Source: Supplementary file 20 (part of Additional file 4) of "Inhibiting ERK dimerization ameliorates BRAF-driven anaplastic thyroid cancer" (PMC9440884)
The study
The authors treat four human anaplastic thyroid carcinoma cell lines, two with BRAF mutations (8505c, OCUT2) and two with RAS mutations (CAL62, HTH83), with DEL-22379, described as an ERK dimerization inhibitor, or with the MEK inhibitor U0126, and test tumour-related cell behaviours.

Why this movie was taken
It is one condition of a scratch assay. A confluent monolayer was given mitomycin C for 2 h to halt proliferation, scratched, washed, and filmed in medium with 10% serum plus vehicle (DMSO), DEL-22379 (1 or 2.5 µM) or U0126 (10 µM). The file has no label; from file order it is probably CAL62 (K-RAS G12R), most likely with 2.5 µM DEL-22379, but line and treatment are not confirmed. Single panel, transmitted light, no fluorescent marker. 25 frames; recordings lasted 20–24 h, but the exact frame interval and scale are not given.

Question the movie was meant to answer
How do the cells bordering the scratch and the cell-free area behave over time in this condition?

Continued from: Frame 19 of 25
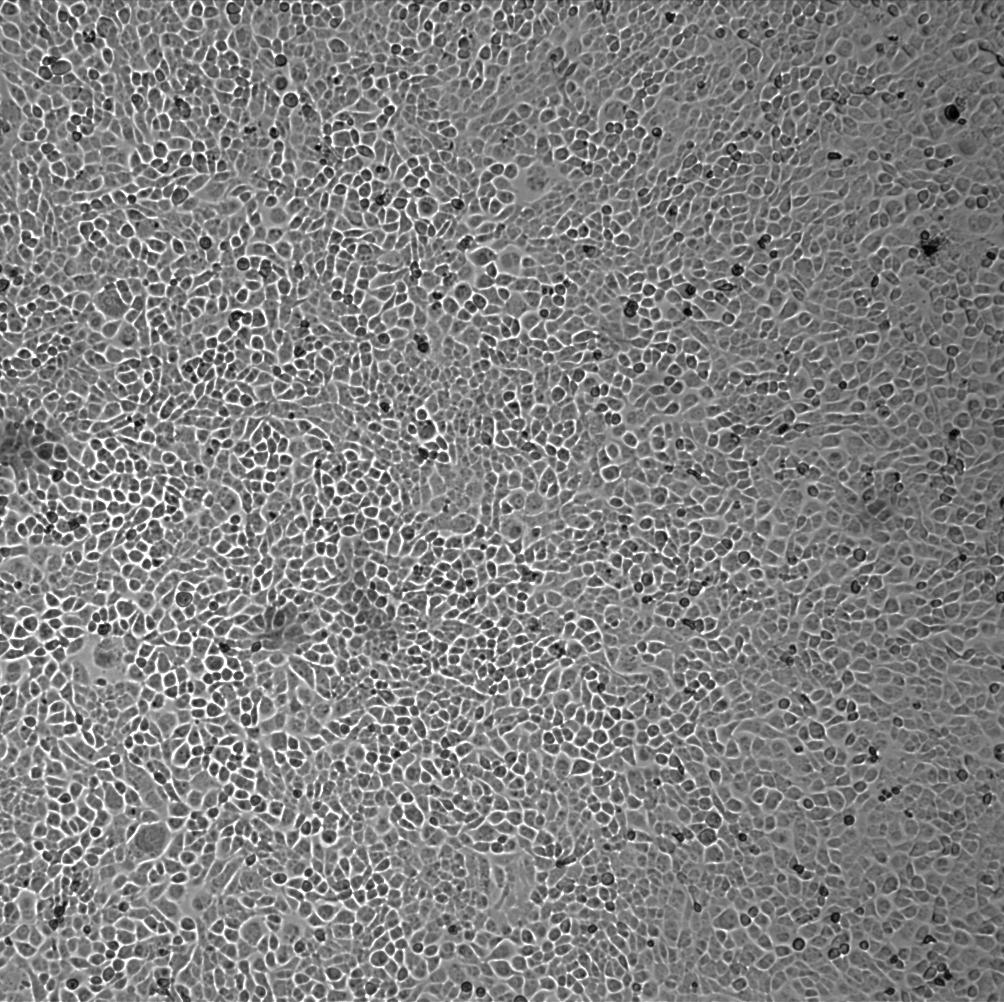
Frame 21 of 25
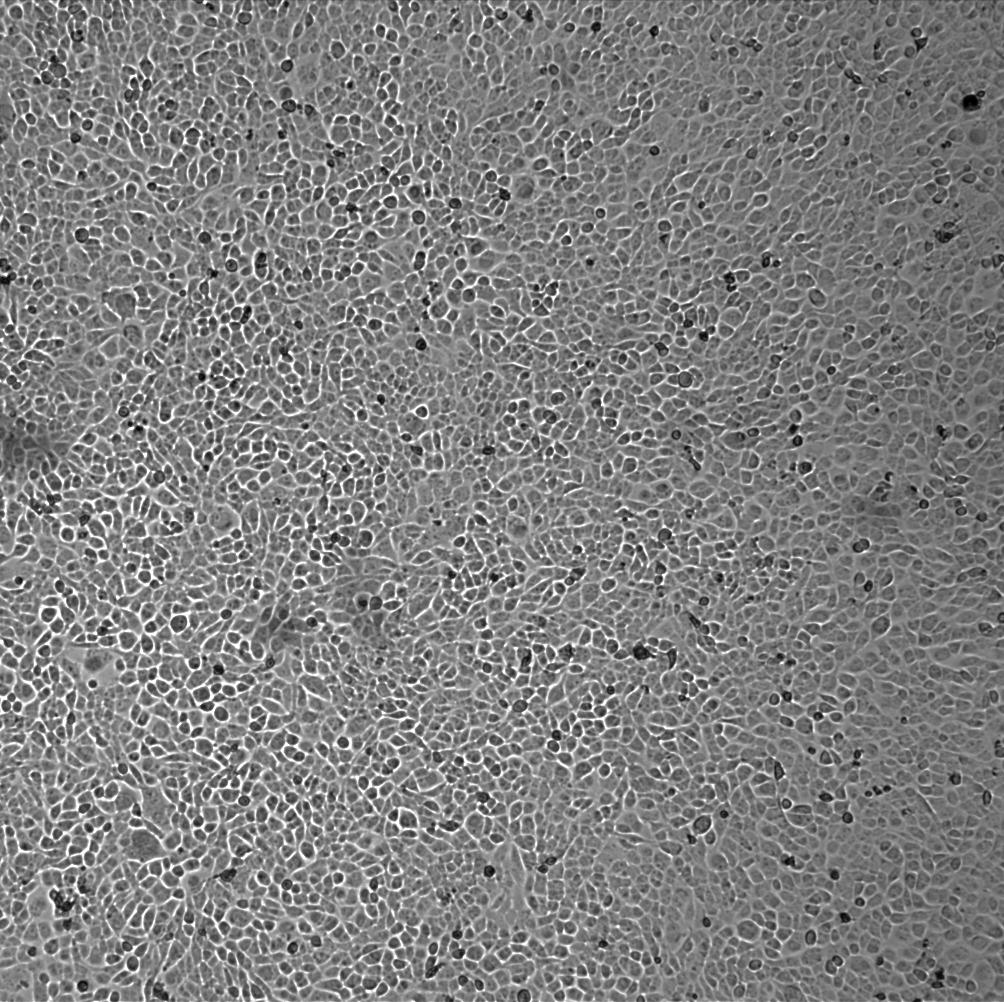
The compact cells are still exchanging places, about ten frames after closure, and have again crept over or against the giant cell in the upper sheet. Its nuclear region is visible at nearly the same site, but most of its pale cytoplasm is hidden. The flat lower-side cell stays put while its wide apron becomes narrower and more angular; retraction or encroachment by neighbours could explain this.

The large lower-side cell has lost its smooth, round outline and become angular, with a tapered side. It lay flat early in the recording and rounded up around the time the sheets met, so this is probably respreading through new adhesions and actin protrusion. A cell that only entered mitosis would be expected to divide or flatten again; this one has flattened without visibly dividing, which would fit mitotic slippage in a polyploid cell, but that is a guess. Neighbours have deformed it before, so the new shape needs to persist to count.

The dying cell's remains moved about one cell diameter, together with a nearby dark, round cell and a large, flat one. This suggests that the surrounding layer is drifting locally and weakens my earlier reading of displacement as loosened adhesion. Death remains scattered, without obvious spread.

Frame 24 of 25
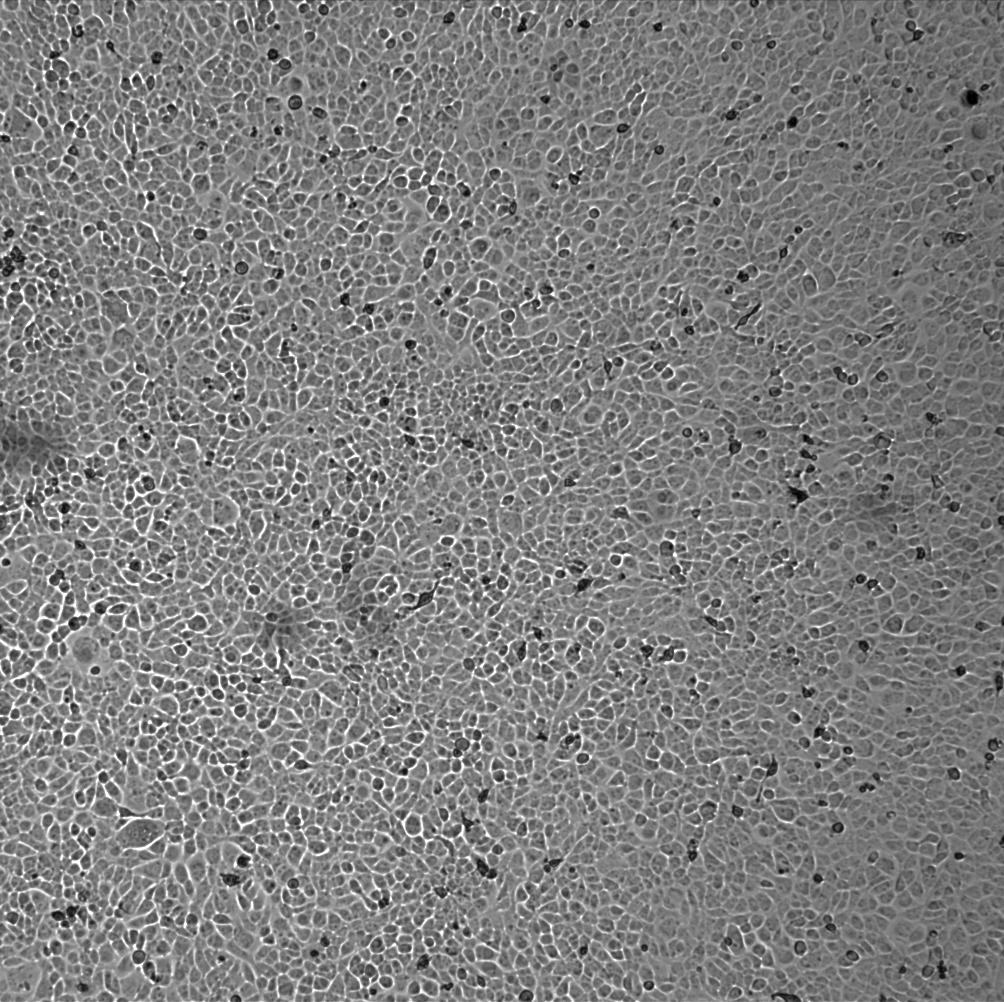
The joined layer is becoming more uniform while its cells still trade places. Across much of the former gap and lower flank, compact cells now have thinner, less bright borders and more polygonal outlines, with fewer pale spaces between them. They have probably flattened and packed more evenly as cortical tension and adhesion balance out, although a focus change could add to this. Few compact cells can be matched across the whole interval, so crowding has not frozen them, but from one frame to the next some small groups now keep their arrangement. Rearrangement may be starting to slow.

The large lower-side cell has stayed angular and is now lens-shaped, with pointed ends. This persistence favours adhesion and respreading over the brief squeezing by neighbours seen earlier, though they may still shape it. The flat cell nearby has drawn its apron into a rounder margin around its nucleus, through retraction or encroachment.

Several dark, drawn-out cells are visible, one with long thin processes. They may be crawling on the layer or shrinking and dying; dark shape alone cannot decide. Widespread detachment is still not visible.

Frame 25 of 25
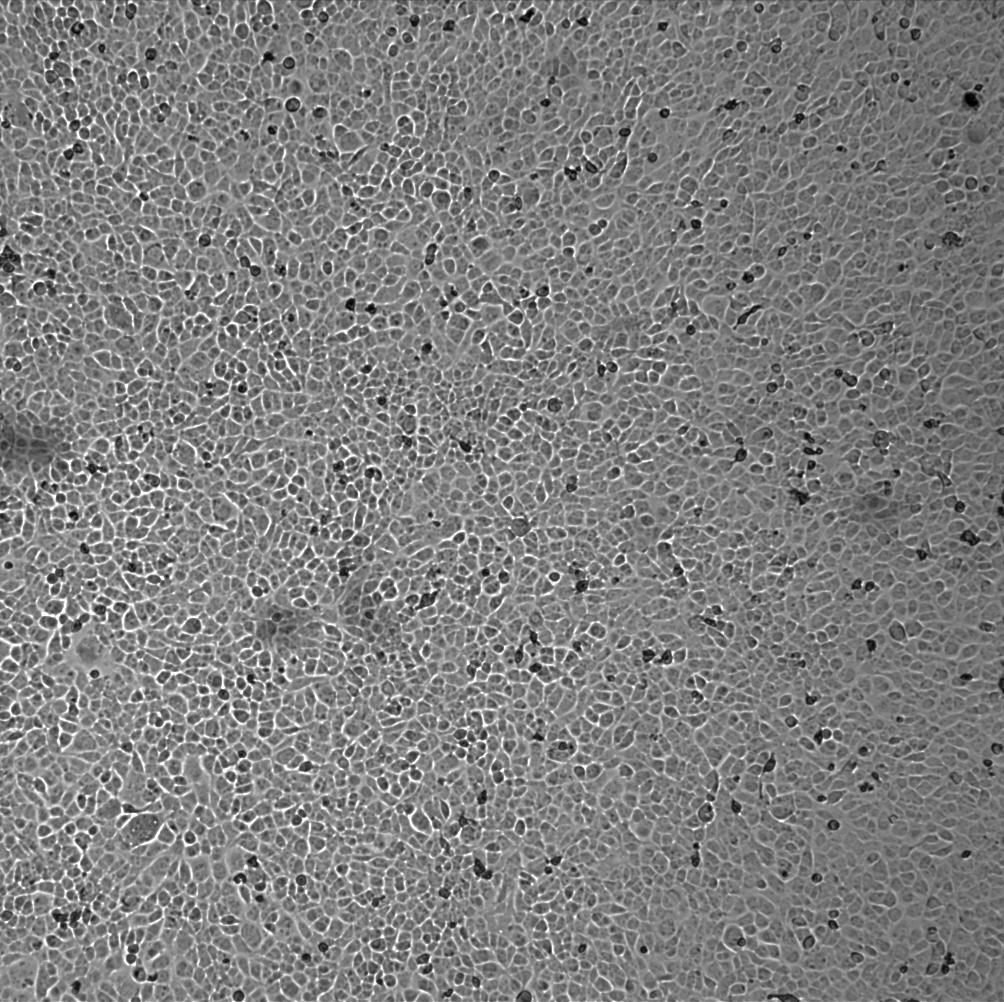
The closed layer ends the recording still rearranging, but more slowly. Many compact cells change neighbours again, yet more small groups and dark cells than before can be recognised in the same arrangement as in the last frame, in the former gap and both flanks. The compact cells remain mostly polygonal and close-packed, so closer packing and firmer contacts may be starting to hold them; waning motility from drug or mitomycin C is an alternative. A large, angular cell among them also holds its place, perhaps because its wider contact area gives it more adhesion.

The lens-shaped lower-side cell stays partly spread, which again favours real adhesion. One dark cell with long processes has shortened them and thickened its body, probably retracting as it dies or detaches, while others stay elongated. Where one dark, round cell stood, two smaller ones now sit side by side. This could be a division escaping mitomycin C or a neighbour arriving; one pair cannot decide.

Under this unconfirmed treatment, border cells migrated, intermingled and closed the gap before the midpoint, then kept moving before slowing near the end. Whether ERK-pathway inhibition affected them needs an identified vehicle control.

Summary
Two sheets of cells closed a scratch mainly by migrating as loosely attached individuals. Mitomycin C should have limited division. Frame times are not given; if 25 frames span 20–24 h evenly, each interval is roughly 50–60 min.

Border cells were compact and inactive in frame 1, spread slightly by frame 2 and were migrating by frame 5. Over frames 5–9 the open area shrank at a steady 5% of the field per frame, with most stretches of both fronts gaining one to three cell diameters and single cells moving ahead, some behind broad lamellipodia, others teardrop- or spindle-shaped. The populations met in frame 9, and no continuous gap remained by frame 11, perhaps 8–10 h in. Actin protrusion and adhesion turnover probably drove this, with weak cell–cell adhesion letting cells separate and mix, but neither molecular step was measured.

After closure, compact cells kept changing neighbours, passing over or beside slow giant cells. By frames 24–25 the layer was flatter and more polygonal, and rearrangement was slowing, with scattered dark, probably dying cells.

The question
The movie clearly answers how border cells and the gap behave in this condition, but alone does not show what the treatment changed. Border cells lost their straight margin (frames 1–5), advanced without slowing and partly dispersed (frames 5–8), bridged the gap (frames 9–10) and removed the last open pockets by frame 11. Cell density there evened out by frame 12, with no lasting seam.

Three neighbouring movies with similar-looking cells, also unlabelled, give a scale. The gap was half closed at about frame 6.3 here, 6.9 in supplementary file 18, 5.8 in file 19 and 8.3 in file 21; files 18 and 19 also closed by frame 11 or 12, while file 21 kept a small opening to the end. If the files run vehicle, two DEL-22379 doses, then U0126, this condition closed as fast as vehicle and only the MEK inhibitor slowed closure. That order is a guess, each condition is one movie, and without an ERK activity or dimer readout inhibition itself cannot be confirmed.

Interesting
The gap was just over a third of the field, yet the final layer is confluent. Cells may have flattened, arrived from outside the field or escaped mitomycin C; flattening is likely (moderate confidence), the balance unknown. Nuclear labelling with cell counts, areas and EdU would separate these.

Large, flat cells moved little while compact cells bypassed or covered them, but two changed shape strikingly. One lay flat early, rounded up by frame 10 and respread by about frame 20 without visible division. In another place a flat cell gave way to a large round one in frame 13, which blebbed and broke down from frame 15. The shape changes are fairly certain, though that the second was the same cell is only probable; mitotic entry followed by slippage or death in polyploid cells is a guess. DNA content and a live histone marker would test this.

Cells kept exchanging neighbours long after closure and slowed only near the end, while very dark, compact or irregular objects rose from about 29 in frame 17 to 55 in frame 25. The first suggests weak, delayed contact arrest (moderate confidence). The second could be delayed death from mitomycin C or drug, or cells crawling on the layer (low confidence); over the same frames the count changed little in files 18 and 19 and rose in file 21. Tracking with E-cadherin staining, and a live caspase reporter with and without each drug, would test them.

